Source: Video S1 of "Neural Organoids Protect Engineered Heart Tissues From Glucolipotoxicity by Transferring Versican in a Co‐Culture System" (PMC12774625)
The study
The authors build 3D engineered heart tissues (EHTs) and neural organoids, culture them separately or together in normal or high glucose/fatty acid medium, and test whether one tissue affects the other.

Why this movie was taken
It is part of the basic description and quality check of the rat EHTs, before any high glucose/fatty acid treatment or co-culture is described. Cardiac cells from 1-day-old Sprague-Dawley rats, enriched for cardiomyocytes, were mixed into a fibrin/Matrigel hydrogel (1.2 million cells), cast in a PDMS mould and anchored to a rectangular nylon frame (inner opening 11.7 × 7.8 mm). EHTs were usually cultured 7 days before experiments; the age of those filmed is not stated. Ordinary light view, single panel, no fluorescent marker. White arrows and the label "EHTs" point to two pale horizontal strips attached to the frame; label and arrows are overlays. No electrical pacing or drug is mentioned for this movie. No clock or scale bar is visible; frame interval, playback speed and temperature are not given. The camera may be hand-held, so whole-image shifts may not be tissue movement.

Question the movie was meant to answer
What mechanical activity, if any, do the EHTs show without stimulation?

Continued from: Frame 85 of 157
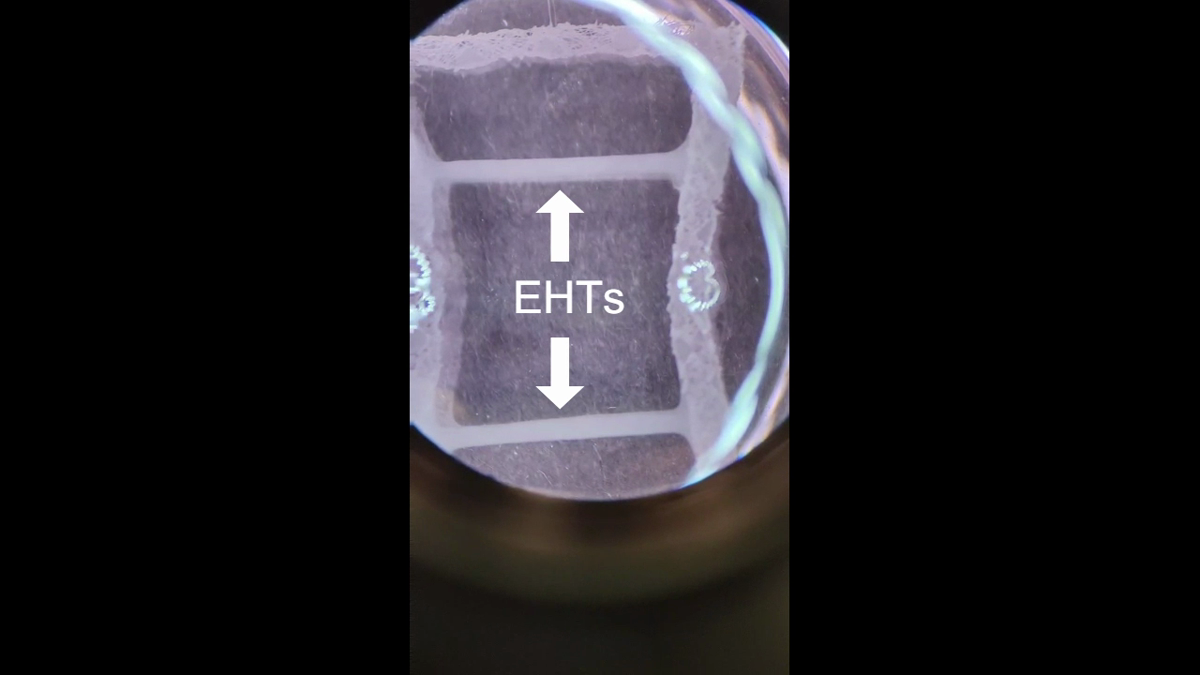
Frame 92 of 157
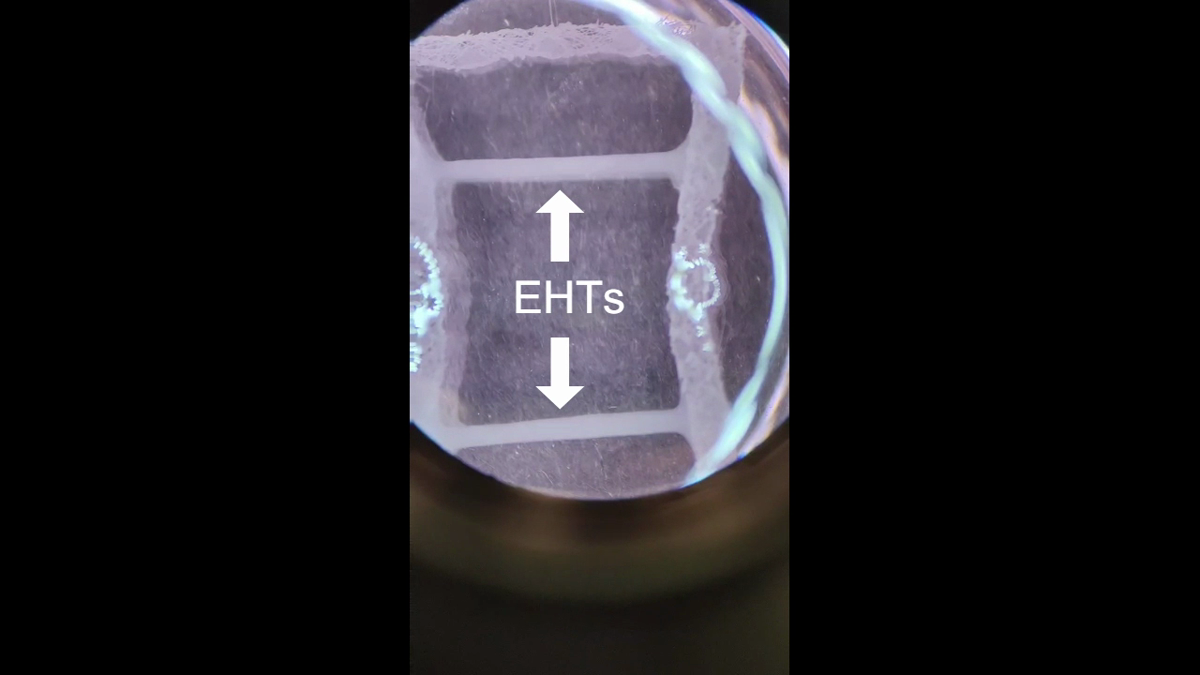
The active strip completes the shortening phase of its second visible twitch and now holds near peak. Its anchors close by another 2% or so, both bars moving inward by similar amounts once the slide of the whole view is allowed for. The glints keep spreading until about frame 90, then hardly change, so muscle force and the bent nylon's recoil are roughly balanced and relaxation has not begun.

The strip reaches about 7.5% shortening, much as in its previous beat, and most of the rise again takes 7–8 frames. Excitation therefore probably recruits much the same cardiomyocytes each time, with similar calcium release, and calcium stores refilled enough in about 29 frames to support an equal pull. A difference of one frame in rise time is too small to suggest slower spread or a new site of origin.

The near-end strip's ends are drawn in by nearly 5%, again without thickening, so it remains a passive load. Both strips stay straight and attached.

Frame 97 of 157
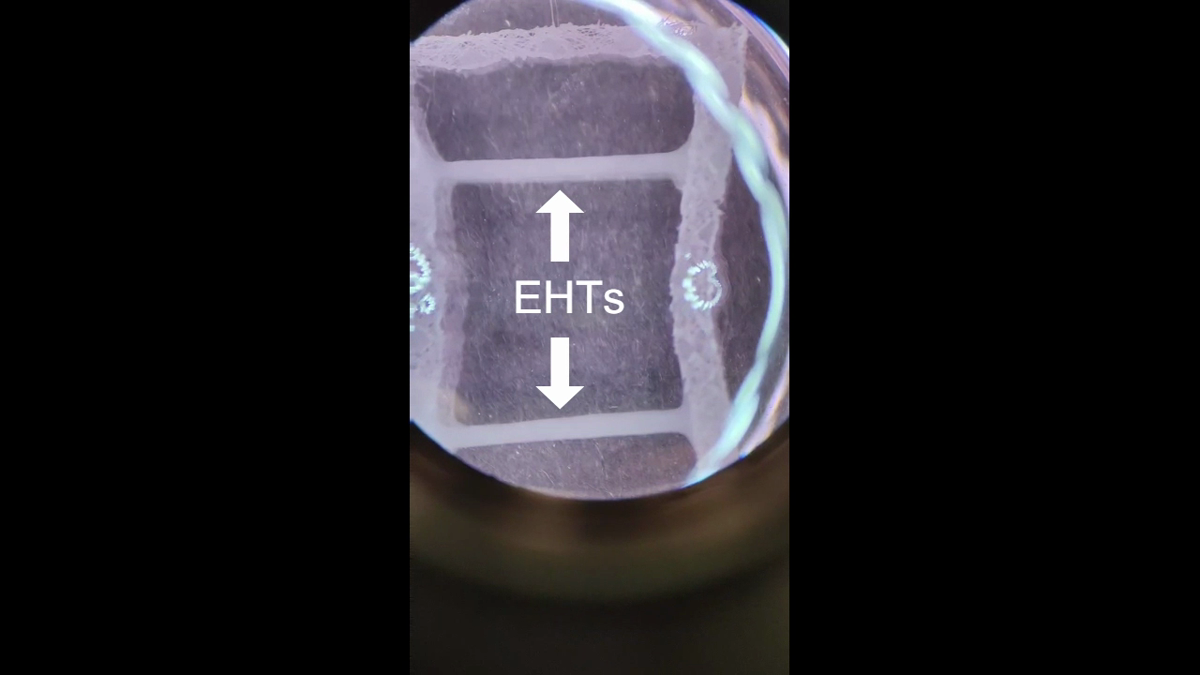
The active strip begins relaxing from its second visible twitch. It holds near peak shortening through about frame 93, then releases slowly at first and faster by frames 95–97. The glints on both anchor bars shrink together as the bars tilt back. The opening widens by about 2% beside this strip and a little less beside the near-end one, both bars moving outward, so recoil is still under way.

From onset to clear release took about 14–15 frames, within a frame of this strip's previous beat, and the depth was similar too. Once triggered, the contraction therefore runs a reproducible course, which suggests that calcium release and removal vary little between beats. SERCA and sodium–calcium exchange are probably lowering calcium again, letting cross-bridges detach until the bent nylon can restretch the tissue. Both strips remain straight and attached, still under tension.

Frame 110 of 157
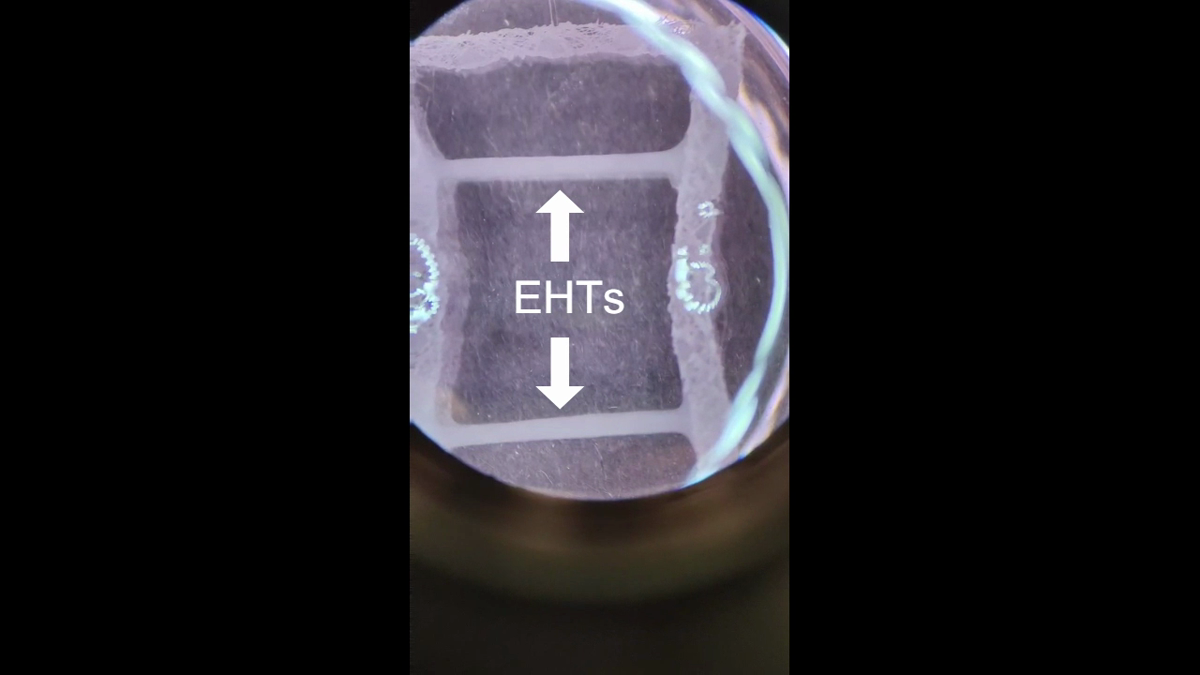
The near-end strip fires again, for the first time since the opening beat, while the other strip is still relaxing. Recoil continues to about frame 102, with about a third of the other strip's shortening still present. The opening then narrows by more than 4% beside the near-end strip by frame 110, but by less than 2% beside the other. The extra glint on the bar near that strip returns as in the first beat, and the strip thickens again.

The swing back to the first beat's ratio shows the strips alternating as the source of pull, not one tissue beating unevenly. The near-end strip has waited about 72 frames, whereas the other fired twice in between, 29 frames apart. Excitation of one strip therefore does not carry to the other, and each is probably paced by its own cells.

Most of the rise takes about 7 frames, as in this strip's first beat. As at frame 51, one strip starts while the other is recoiling, so mechanical triggering remains possible, but the beat near frame 80 began without it. Both strips remain attached without visible tearing.

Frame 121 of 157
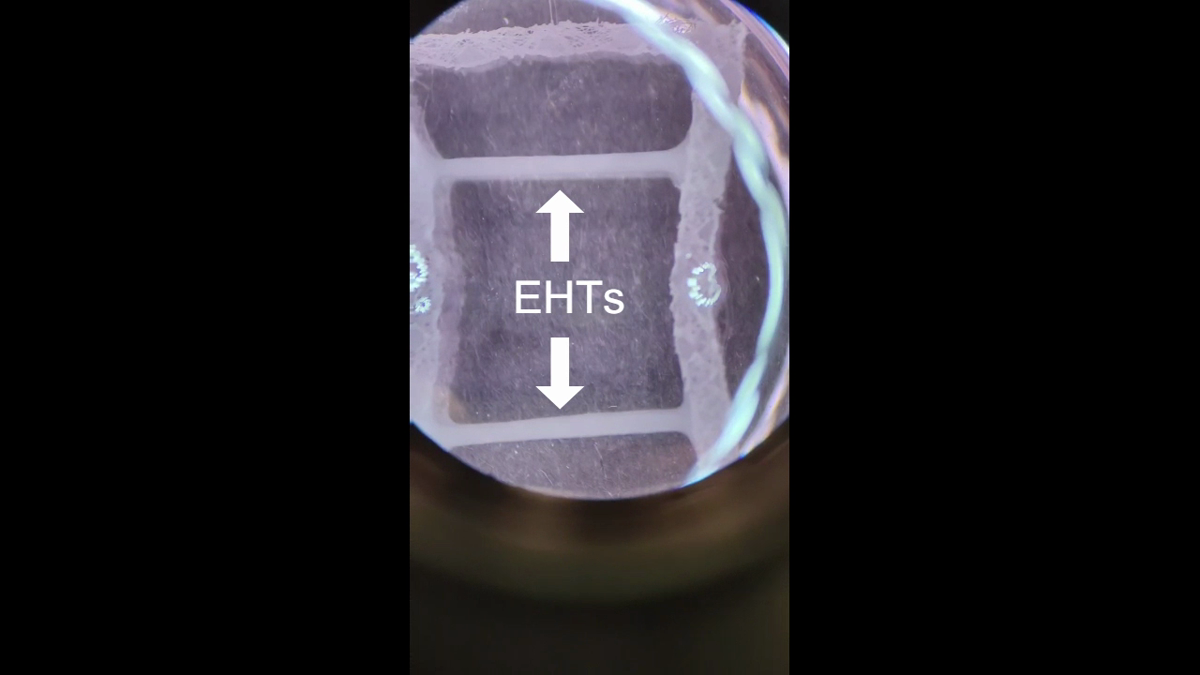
The near-end strip sustains its second twitch, then begins to relax. It stays near peak shortening through about frame 115, with the anchor bars and their glints almost still, so muscle force roughly balances the bent nylon. Release is barely detectable by frame 117 and clear by 119–121, when the glints shrink and the bars swing apart. From the peak, the opening widens by about 3% beside the near-end strip and 2% beside the other, the ratio expected when the near-end strip drives the motion.

Onset to clear release took about 16 frames, as in this strip's first beat, against 14–15 for both of the other strip's beats. The longer plateau therefore looks like a property of this strip rather than random variation between beats. Calcium could be cleared slightly more slowly in its cells, or its load could differ; a gap of one or two frames in two beats each is thin evidence.

SERCA and sodium–calcium exchange are probably lowering calcium faster than cross-bridges can sustain force, so the frame restretches both strips. Recoil is not yet shown to be complete.

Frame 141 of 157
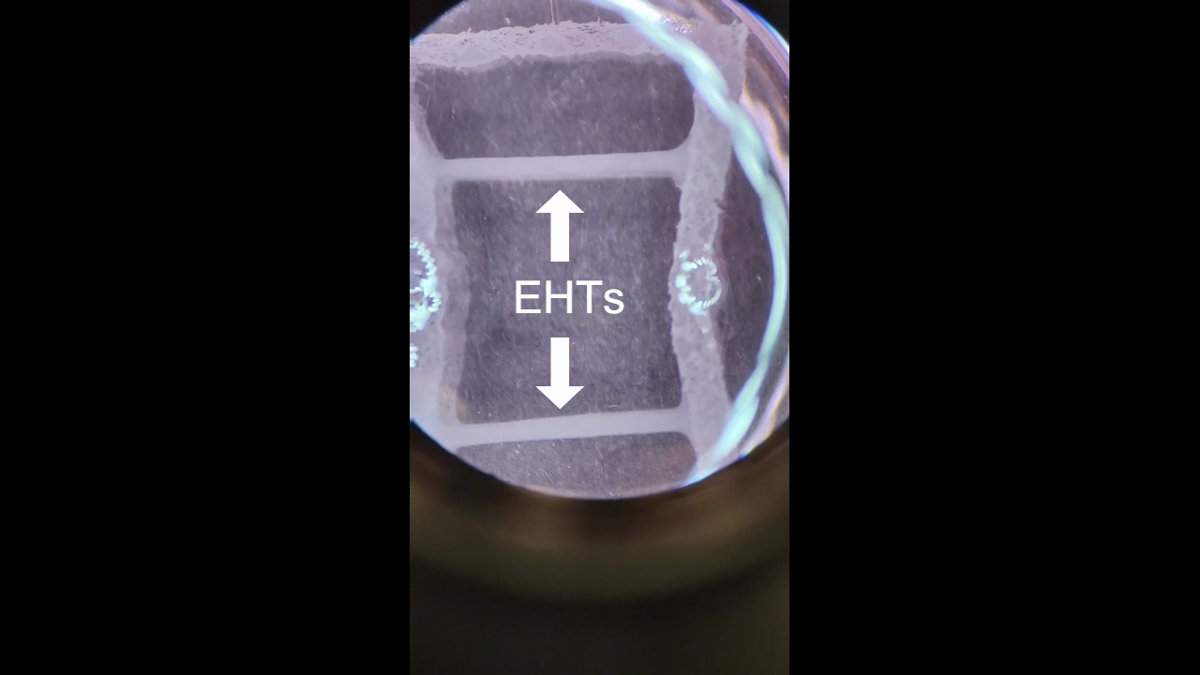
The near-end strip finishes relaxing, both strips rest, and then the other strip fires its third visible twitch. The glints on the anchor bars shrink quickly to about frame 124, then more slowly until about 130, as the last force-bearing cross-bridges probably detach. By then the opening is within about half a percent of its width before the first beat, so little or no contraction lingers. The tissue stays there until frame 135. Both bars then tilt inward from frame 136, and by 141 the opening is about 6% narrower beside the other strip and less than 4% beside the near-end one; a plateau is not yet shown.

This strip last fired near frame 80, so it waited about 55 frames, nearly twice its previous interval of 29. Its pacemaker-like cells may have missed or failed to conduct one beat, due at about frame 108 when the near-end strip was pulling; no separate pull from this strip is detectable then. With only two intervals the ratio may be chance.

This beat, like the one near frame 80, starts from rest, so spontaneous firing does not need the partner's pull. Both strips stay straight and attached as load returns.

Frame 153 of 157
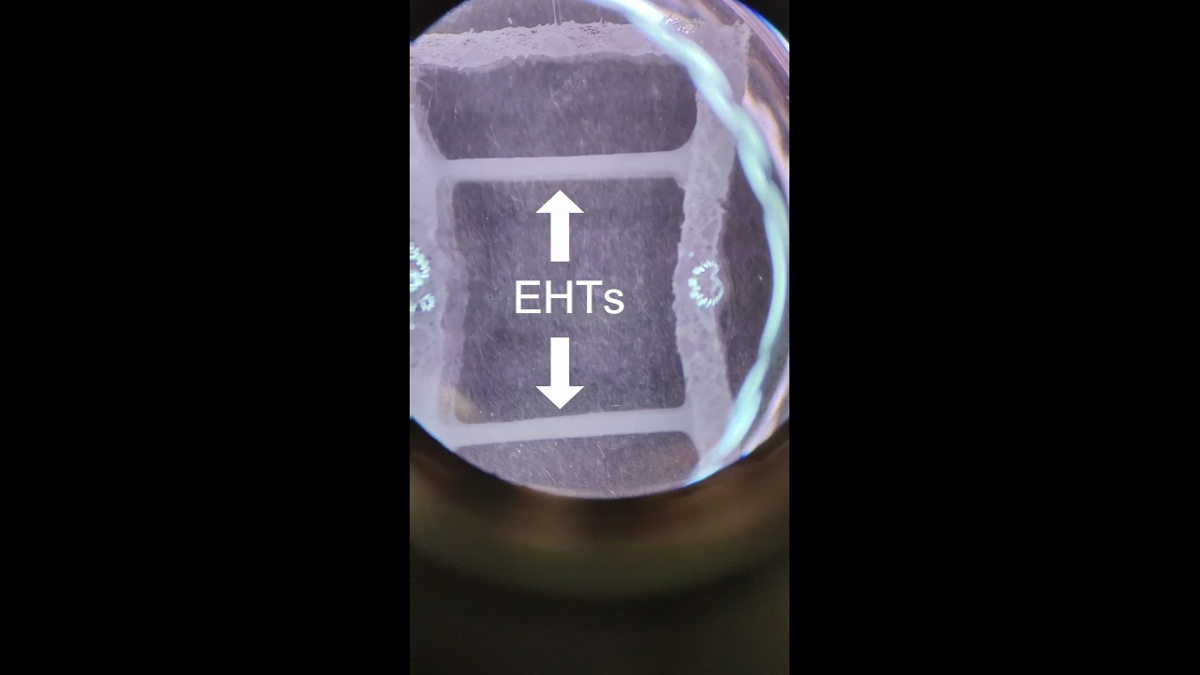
The other strip reaches the peak of its third twitch, holds it briefly and begins to relax. The glints on both anchor bars spread until about frame 143, then change little through 147, so muscle force and the bent nylon's recoil roughly balance. Release is slight at 149 and faster by 151–153, as the glints shrink and both bars move outward, widening the opening by almost 3% beside this strip and 2% beside the near-end one. Recoil is still under way.

The strip shortens by about 7.5%, as in its two earlier beats, and onset to clear release again takes about 14–15 frames, although it had waited about 55 frames instead of 29. Contraction size and length therefore hardly depend on the interval. That suggests that calcium release and clearance run a fairly stereotyped course once triggered, while the spontaneous trigger is what varies. A longer pause could load the sarcoplasmic reticulum with more calcium, but no stronger pull appears, as if loading was already near its limit or the difference is too small to bend the nylon further. Both strips stay straight and attached.

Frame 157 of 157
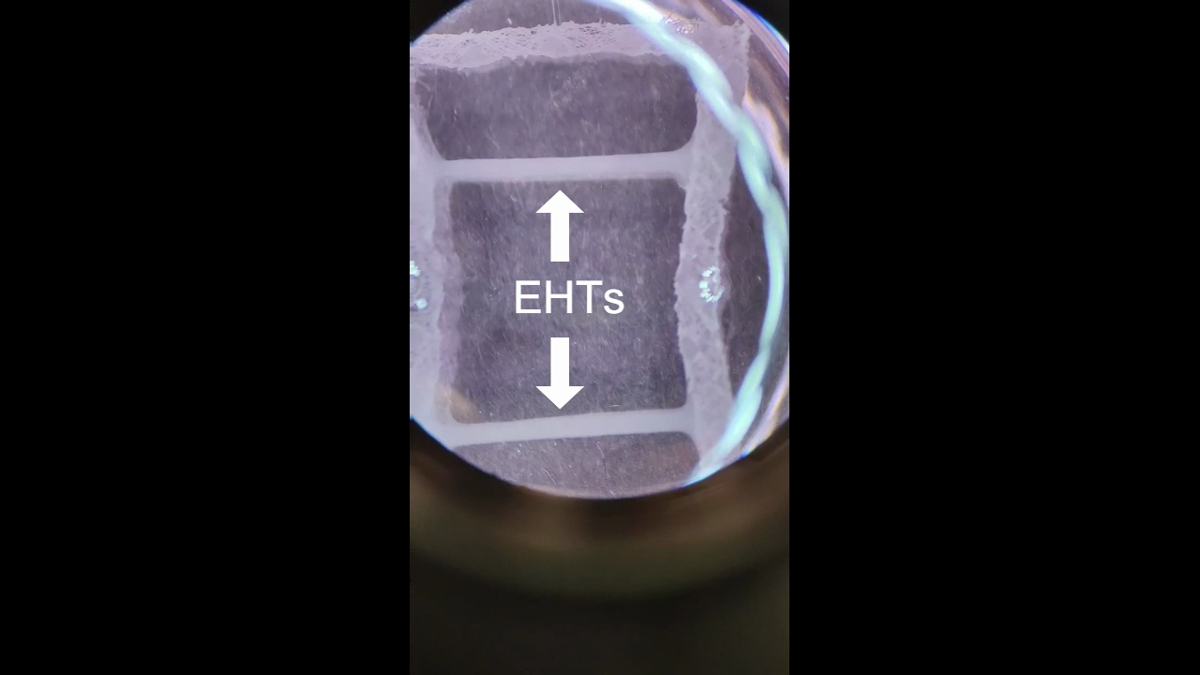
The other strip is still relaxing from its third twitch when the movie ends. The anchor bars move farther apart and their glints keep shrinking, most clearly through frame 155 and then in smaller steps, as the nylon restretches both strips. About a third of the beat's shortening remains, so calcium is probably falling with few cross-bridges left to resist the recoil, but full relaxation is not shown.

Across the movie, both EHTs beat without pacing and pull hard enough to bend their shared frame, without visible tearing or slippage. They do not beat together. The near-end strip fires near frames 30 and 102, the other near frames 51, 80 and 136. What looks like one uneven rhythm is therefore two separate ones overlaid, each strip carrying the other passively while it contracts. Each strip's own beats are alike in size and length, while its timing varies, though without a clock no rate follows. Calcium or voltage imaging of both strips would show whether any excitation passes between them.

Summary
Each EHT is a cord of neonatal rat heart cells in a compacted fibrin/Matrigel gel, anchored at both ends to a flexible nylon frame. Spontaneous action potentials presumably spread through gap junctions within a strip and raise cytosolic calcium, and the sarcomeres then shorten together. The active strip pulls the opposite side bars inward; as calcium is cleared, the bent nylon restretches it.

The tissue stayed quiet until about frame 30, then twitched five times, but the two strips took turns. The strip nearer the visible end of the frame (near-end strip) fired near frames 30 and 102; the other fired near frames 51, 80 and 136. In each beat the opening narrowed more beside the active strip, by about 6–7% for the near-end strip and 7–8% for the other, and the active strip thickened slightly while its partner did not. Shortening was quick, slowed to a plateau and recoiled. Onset to clear release took about 16 frames in the near-end strip and 14–15 in the other. Two beats (51 and 102) began before the partner had relaxed. The movie ended during the fifth relaxation. Both strips stayed straight and attached. Calcium, voltage and sarcomeres are not visible, and without a clock I cannot give durations or a rate.

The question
Both EHTs contract spontaneously and repeatedly, hard enough to bend their anchors, and they do so independently of each other. Opposed inward motion of the bars in frames 30–42, 51–63, 80–92, 102–113 and 136–147, each followed by outward recoil, rules out camera drift. Compare frame 40 with 61, or 112 with 146: the narrowing shifts from one strip's anchors to the other's. Force, beat rate, conduction and reproducibility across more EHTs are not measured. In other work rat EHTs kept in epinephrine beat in fast bursts separated by long pauses (PMC4160570), so a short clip need not show the usual pattern.

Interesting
First, the strips share a frame but not a trigger. Each probably has its own pacemaker-like cells, with no effective electrical path across the nylon. Confidence is high that they alternate as the source of pull and moderate for the cause. Voltage or calcium imaging of both strips, then cutting one, would test it. A bulk measure of the whole construct would mistake two rhythms for one irregular one.

Second, each strip repeats its own contraction closely. The other strip shortened equally after waits of about 29 and 55 frames, so its trigger varies more than its calcium cycle appears to. The second wait is nearly twice the first, which could mean a missed or unconducted beat. Confidence is low with two intervals; longer recording with calcium imaging would test it.

Third, two of the five beats began during the partner's recoil. The frame may pass a mechanical signal, since stretch and release both briefly raise beat rate in neonatal and fetal murine cultures (PMC9541716), and human cardiac spheroids coupled only by a movable surface can synchronise (PMC8313529). Confidence is very low: the beats near frames 80 and 136 began from rest. Moving the bars by hand at set times, with and without blebbistatin, would test it.

